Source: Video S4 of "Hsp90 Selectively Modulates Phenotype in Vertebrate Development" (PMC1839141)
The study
The authors partially reduce the function of Hsp90, a protein-folding chaperone, in zebrafish embryos using inhibitor drugs (radicicol or 17AAG) or morpholinos, and examine how wild-type and mutant strains develop.

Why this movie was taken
It belongs to a set of heart movies of embryos with or without Hsp90 inhibition. This embryo was treated with radicicol. In the matching experiments on wild-type strains, 10 µM drug was added at 30% epiboly (about 4.6 h after fertilization), left overnight at 28 °C and washed out; the exact strain and dose for this embryo are not stated. Hearts were scored in live, partially anaesthetised embryos at 48–72 h, in ventral view under an inverted microscope. Normally the heart tube bends into an S-shaped loop at about 22–30 h, placing the ventricle to the right of the atrium. Single greyscale transmitted-light view, no fluorescent marker. Frame interval, scale and which image side is the embryo's left are not given.

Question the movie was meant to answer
How are the heart chambers arranged in a living embryo after radicicol treatment?

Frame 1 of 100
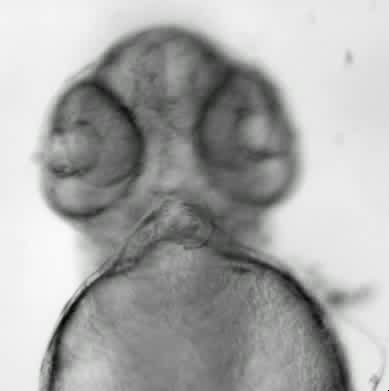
The heart of this zebrafish embryo lies in the narrow space between the underside of the head and the front of the yolk. Blood returning over the yolk enters the atrium, crosses the atrioventricular canal into the ventricle, and leaves through the outflow tract toward the gill arches. An inner endocardium lines the contracting myocardium, and a thin pericardium encloses both. Normally, left-right signals and changes in heart muscle cell shape and position bend the straight tube so that the ventricle comes to lie right of the atrium. Hsp90 stabilises many kinases and other signalling proteins, so radicicol given from gastrulation could disturb laterality, heart tube assembly or looping. The movie asks how the chambers ended up.

The embryo has formed a head with two eyes, each with a lens, so early patterning was not abolished. A small, rounded mass of tissue, probably part of the heart, sits at the yolk's apex near the midline, and a thinner band of tissue slopes from it along one flank of the yolk. The pericardial space looks shallow, without gross swelling. I cannot yet separate atrium from ventricle: one still shows neither beating nor flow, and the embryo's left side is not marked.

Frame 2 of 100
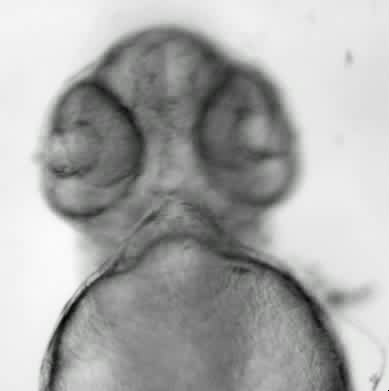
The heart is probably beating, and this frame seems to catch the rounded lobe relaxing rather than contracting. Its outer edge lies farther from the band than before, while its sharp lower wall has faded, leaving the yolk's edge as a smooth arc. A relaxing chamber would stretch outward and thin its wall in this way, though part of the fading may be a shift out of focus. The band along the yolk flank is slightly narrower, and the fine texture at its lower end has cleared, as if it were beginning to empty. The eyes, brain and yolk flanks stay in place, so the movement is local to the heart region and the lobe is very likely heart tissue.

If so, the radicicol-treated embryo still built working contractile muscle. One change cannot show which chamber contracts first or how fast the heart beats, and no single blood cell can be followed. The order of contraction, normally atrium before ventricle, would help identify the lobe and band.

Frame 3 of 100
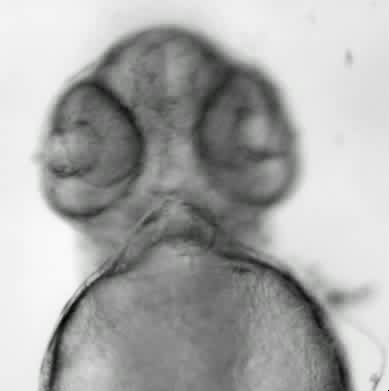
The heart has probably moved on to a filled lobe: the lobe now shows a distinct curved outer wall bulging toward the side away from the band, with its lower edge overlapping the front of the yolk, and its interior is the darkest so far. Blood entering a relaxed chamber would stretch the wall and darken the interior, because blood cells block transmitted light. The eyes, brain and yolk flanks have not moved, so motion confined to this spot fits heart muscle better than embryo drift.

The band remains mostly smooth, with only slight texture returning at its lower end. It may be the inflow or atrial part running along the yolk, having just passed its blood into a ventricular lobe, but the transfer itself falls between frames and this is a guess. Without a left-right reference the looping direction stays open.

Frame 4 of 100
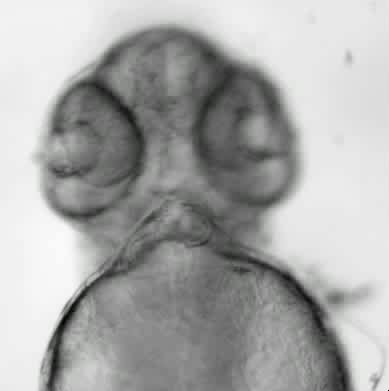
The heart lobe is now contracting or has just contracted: its outer wall has moved inward, away from the yolk flank it bulged toward in the last frame, and its interior has paled. The lower wall has become a sharp, dark, thickened rim of two closely spaced lines, perhaps heart wall and pericardium, or myocardium and endocardium. Heart muscle cells that shorten must thicken, and a chamber that expels its blood cells lets more light through, so all three changes fit ejection better than filling.

The band has meanwhile broadened slightly and its lower part is full of fine grain and lines. Blood cells collecting in a relaxed atrium would give this, though folds in the wall could contribute. Across three frames the lobe has stretched, darkened and then shrunk, while the band was slightly narrowed and smooth before becoming broad and grainy. That is how an atrial band feeding a ventricular lobe should behave, but one beat does not prove it, and the loop direction remains open.

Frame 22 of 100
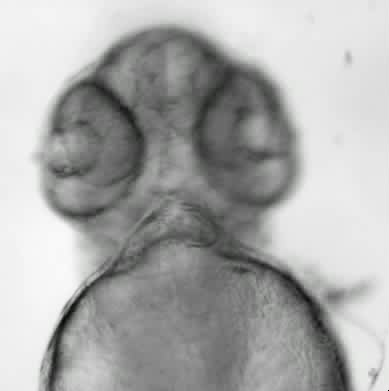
The heart is beating rhythmically, which now replaces the earlier "probably". Each beat spans about two and a half frames, so the small, sharp-walled contracted lobe recurs about every five frames, or every second beat, as in frames 4, 9 and 14. The radicicol-treated embryo has therefore built heart muscle that contracts in a coordinated way, probably under a working pacemaker.

In the latest beat, the band is narrow and smooth while the lobe is stretched and faint-walled. The lobe then darkens and its curved wall draws inward as grain returns to the band, and finally the lobe is pale with a sharp wall while the band is broad and grainy. Band narrowing followed by lobe darkening fits an atrium emptying into a ventricle, with the grain probably blood cells. Because successive frames come from different points in the beat, brief phases are missed and this order is not yet proven. The lobe still lies at the yolk's apex, joined in an arch to the band on one flank. Loop direction is not settled, and the pericardial space has not visibly swollen.

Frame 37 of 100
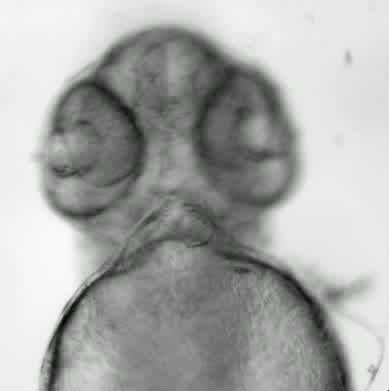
The heart keeps beating in the same arrangement and at the same pace, about two and a half frames per beat, so neither rhythm nor chamber position has visibly changed. The lobe still sits at the yolk's apex, joined to the band along one flank, and the pericardial space remains shallow. The arrangement therefore appears to be a stable product of development rather than a passing pose within a beat.

The latest frames repeat the sequence seen at the start. The lobe first relaxes, with its lower wall fading and its interior pale, while the band is still broad and grainy. It next appears full, rounded and dark over a more compact band. It then shrinks to a pale chamber with a thick, sharp lower rim as the band broadens and regains its grain. The dark phase is probably blood in the lobe, because it comes when the lobe is stretched and clears when the lobe is small. This fits an atrial band passing blood into a ventricular lobe, although the moment of transfer falls between frames. Radicicol has not prevented regionally distinct, rhythmic contraction here; loop direction still cannot be assigned without the embryo's left side.

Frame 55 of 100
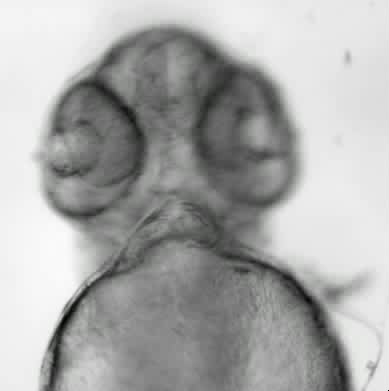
The heart keeps pumping with the same architecture: the lobe at the yolk's apex is still joined to the flank band in an arch, the rhythm is unchanged, and the pericardial space stays shallow. The radicicol-treated heart muscle therefore sustains its rhythm without visible failure or fluid build-up.

The latest beat supports the band being upstream. The band is narrow and smooth while the lobe is stretched to its full extent and beginning to darken. In the next frame the band is broad and grainy again while the lobe is at its darkest and its outer wall is already drawing inward. The lobe then turns pale with a faint double wall as it re-expands, its blood apparently expelled. An atrium that empties into a relaxed ventricle, then refills while the ventricle ejects, would give this order.

The lobe is dark when it is large, so the darkening is better explained by blood cells filling it than by shortened, thickened muscle. Frames this sparse could still mislead about order, and loop direction remains unassigned.

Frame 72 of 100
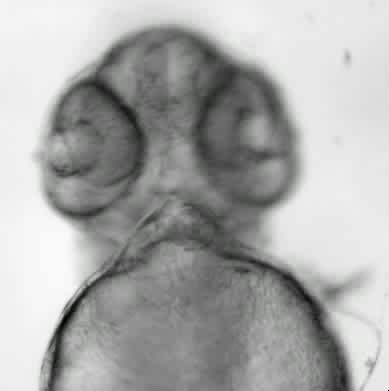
The heart keeps beating with the same architecture: the lobe at the yolk's apex still continues into the flank band, and the pericardial space remains shallow. The radicicol-treated myocardium is therefore still relaxing and shortening regularly, with no visible sign of failure or fluid build-up, and the chambers have not changed position.

The latest beat shows the two chambers working in opposition. The lobe is small, with a sharp lower rim, while the band is broad and grainy. The band then becomes narrow and smooth just as the lobe reaches its largest outline and its outer corner darkens, and afterwards the band is broad and grainy again while the lobe's wall draws inward. An atrial band that empties into a relaxed ventricular lobe, then refills during ventricular ejection, explains this pattern. The match with earlier beats makes alternation of two chambers the best reading. The curved, joined arrangement is stable, but loop direction remains unassigned.

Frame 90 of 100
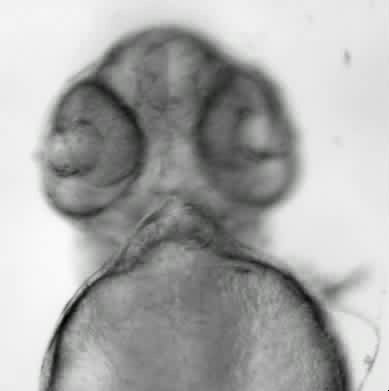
The heart is still pumping in the same curved arrangement, with no visible change in chamber position, rhythm or the shallow pericardial space. The radicicol-treated myocardium therefore sustains its rhythm on a fixed architecture.

In the latest beat, the lobe is small with a dark, sharp lower rim while grainy material is concentrated at the band's lower end. The band then becomes narrow and smooth, and the grain is now in the lobe, which is dark and mottled. Next the band broadens along its length with fresh grain while the lobe's wall is partly drawn in. The grain is probably blood cells, and its appearance in the lobe when the band has emptied suggests atrium-to-ventricle transfer, although no single cell can be followed between frames.

If the band is atrium and this is an unmirrored ventral view, the atrium lies on the embryo's right and the ventricle toward its left, the reverse of normal. That would fit disturbed laterality, but image orientation remains unconfirmed, and one embryo cannot show that radicicol caused it.

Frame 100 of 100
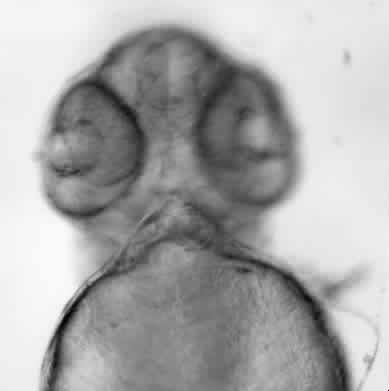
The heart ends the movie still beating on the same curved architecture, so the radicicol-treated embryo keeps a stable chamber arrangement, with a shallow pericardial space.

The last beats repeat the opposition. The lobe is full, rounded and dark over a smooth, compact band; it then shrinks to a pale chamber with a thick rim as grain fills the band's lower end. The band next narrows and clears while the lobe is dark and stretched, and finally broadens as the lobe's wall draws in again. Comparing beats across the movie, the band is narrow for only about a quarter of each beat, roughly half a beat away from the lobe's smallest outline. Brief atrial and longer ventricular contraction would look like this. If the heart beat more than once between some frames, the apparent order could be reversed, but blood would then have to leave the heart along the yolk, which does not fit the anatomy.

A band-shaped atrium is therefore the best reading, giving probable reversed looping if the view is unmirrored. The eyes differ in focus, so a tilted body could exaggerate or mask the sideways offset. Reversal, and any role for Hsp90 loss, would need a known left side and untreated siblings.

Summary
The zebrafish embryonic heart lies between the head and the yolk. Normally blood crosses the yolk into the atrium, passes to the ventricle and leaves toward the gill arches. In this radicicol-treated embryo, the heart beat steadily throughout frames 1–100, at about 2.5 frames per beat (roughly 39 beats, if no beat was skipped between frames). Elapsed time and heart rate are unknown because the frame interval is not given.

A rounded lobe at the yolk's apex joins a band along one flank in a curved arch. The lobe was relaxing in frame 2, full and dark in frame 3, and small with a thick, sharp wall in frame 4; the same states recurred to the end. The band was narrow and smooth for about a quarter of each beat, when the lobe was stretched and darkening, and broad and grainy while the lobe shrank. The two regions therefore alternate, as an atrium and ventricle do.

The myocardium contracts rhythmically, probably paced from the inflow end. Architecture and the shallow pericardial space did not visibly change. Grain, probably blood cells, disappears from the band and then appears in the lobe, so blood probably moves between them, but no single cell could be followed and flow beyond the heart is not shown.

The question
Partly answered. The heart has two alternately contracting regions lying side by side: a lobe near the midline and a band sloping along one flank. The arrangement is the same at every phase of the beat and from start to end of the movie.

The band is probably the atrium, because it runs along the yolk where blood enters, contracts briefly, and empties as the lobe fills; the lobe is probably the ventricle. If the ventral view is unmirrored, the ventricle lies to the embryo's left of the atrium, suggesting reversed looping. In the study's movie of a 17AAG-treated heart captioned as inverted, the beating arch also rises from the same flank in the image, which fits, although that embryo is tilted and its chambers were not identified independently. Sampling too slow for the true heart rate, a mirrored image or body tilt could change the reading, and incomplete looping remains possible. One embryo without a matched control cannot show that radicicol caused it.

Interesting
1. The heart keeps a steady beat without gross pericardial swelling despite its possibly reversed arrangement. Laterality may have been altered while contractile function was largely spared. Confidence is high for beating, moderate for blood moving from band to lobe, low for normal output. High-speed blood-flow imaging, with *southpaw* expression examined in treated siblings, would test this.

2. The band is narrowest roughly half a beat away from the lobe's smallest outline, and the lobe darkens as the band clears. This is expected if excitation passes from atrium to ventricle with a delay, so coordination between chambers seems preserved. Confidence is high for alternation, moderate for band-before-lobe order, because sparse frames could reverse it. Fast imaging with a myocardial calcium reporter and chamber markers would settle the order and identify the chambers.

3. The eyes have formed lenses, but their retinas are translucent, whereas the eyes are nearly black in the study's normal-looping embryo. Eyes are also dark in its 17AAG-treated inverted-heart embryo, so Hsp90 inhibition need not block eye pigment. A younger stage, a pigment mutation or pigment-blocking treatment could explain the difference; a radicicol effect is not excluded. Confidence is high for low pigment, low for its cause. Stage-matched untreated siblings, strain records and pigment-cell markers such as *dct* would help.

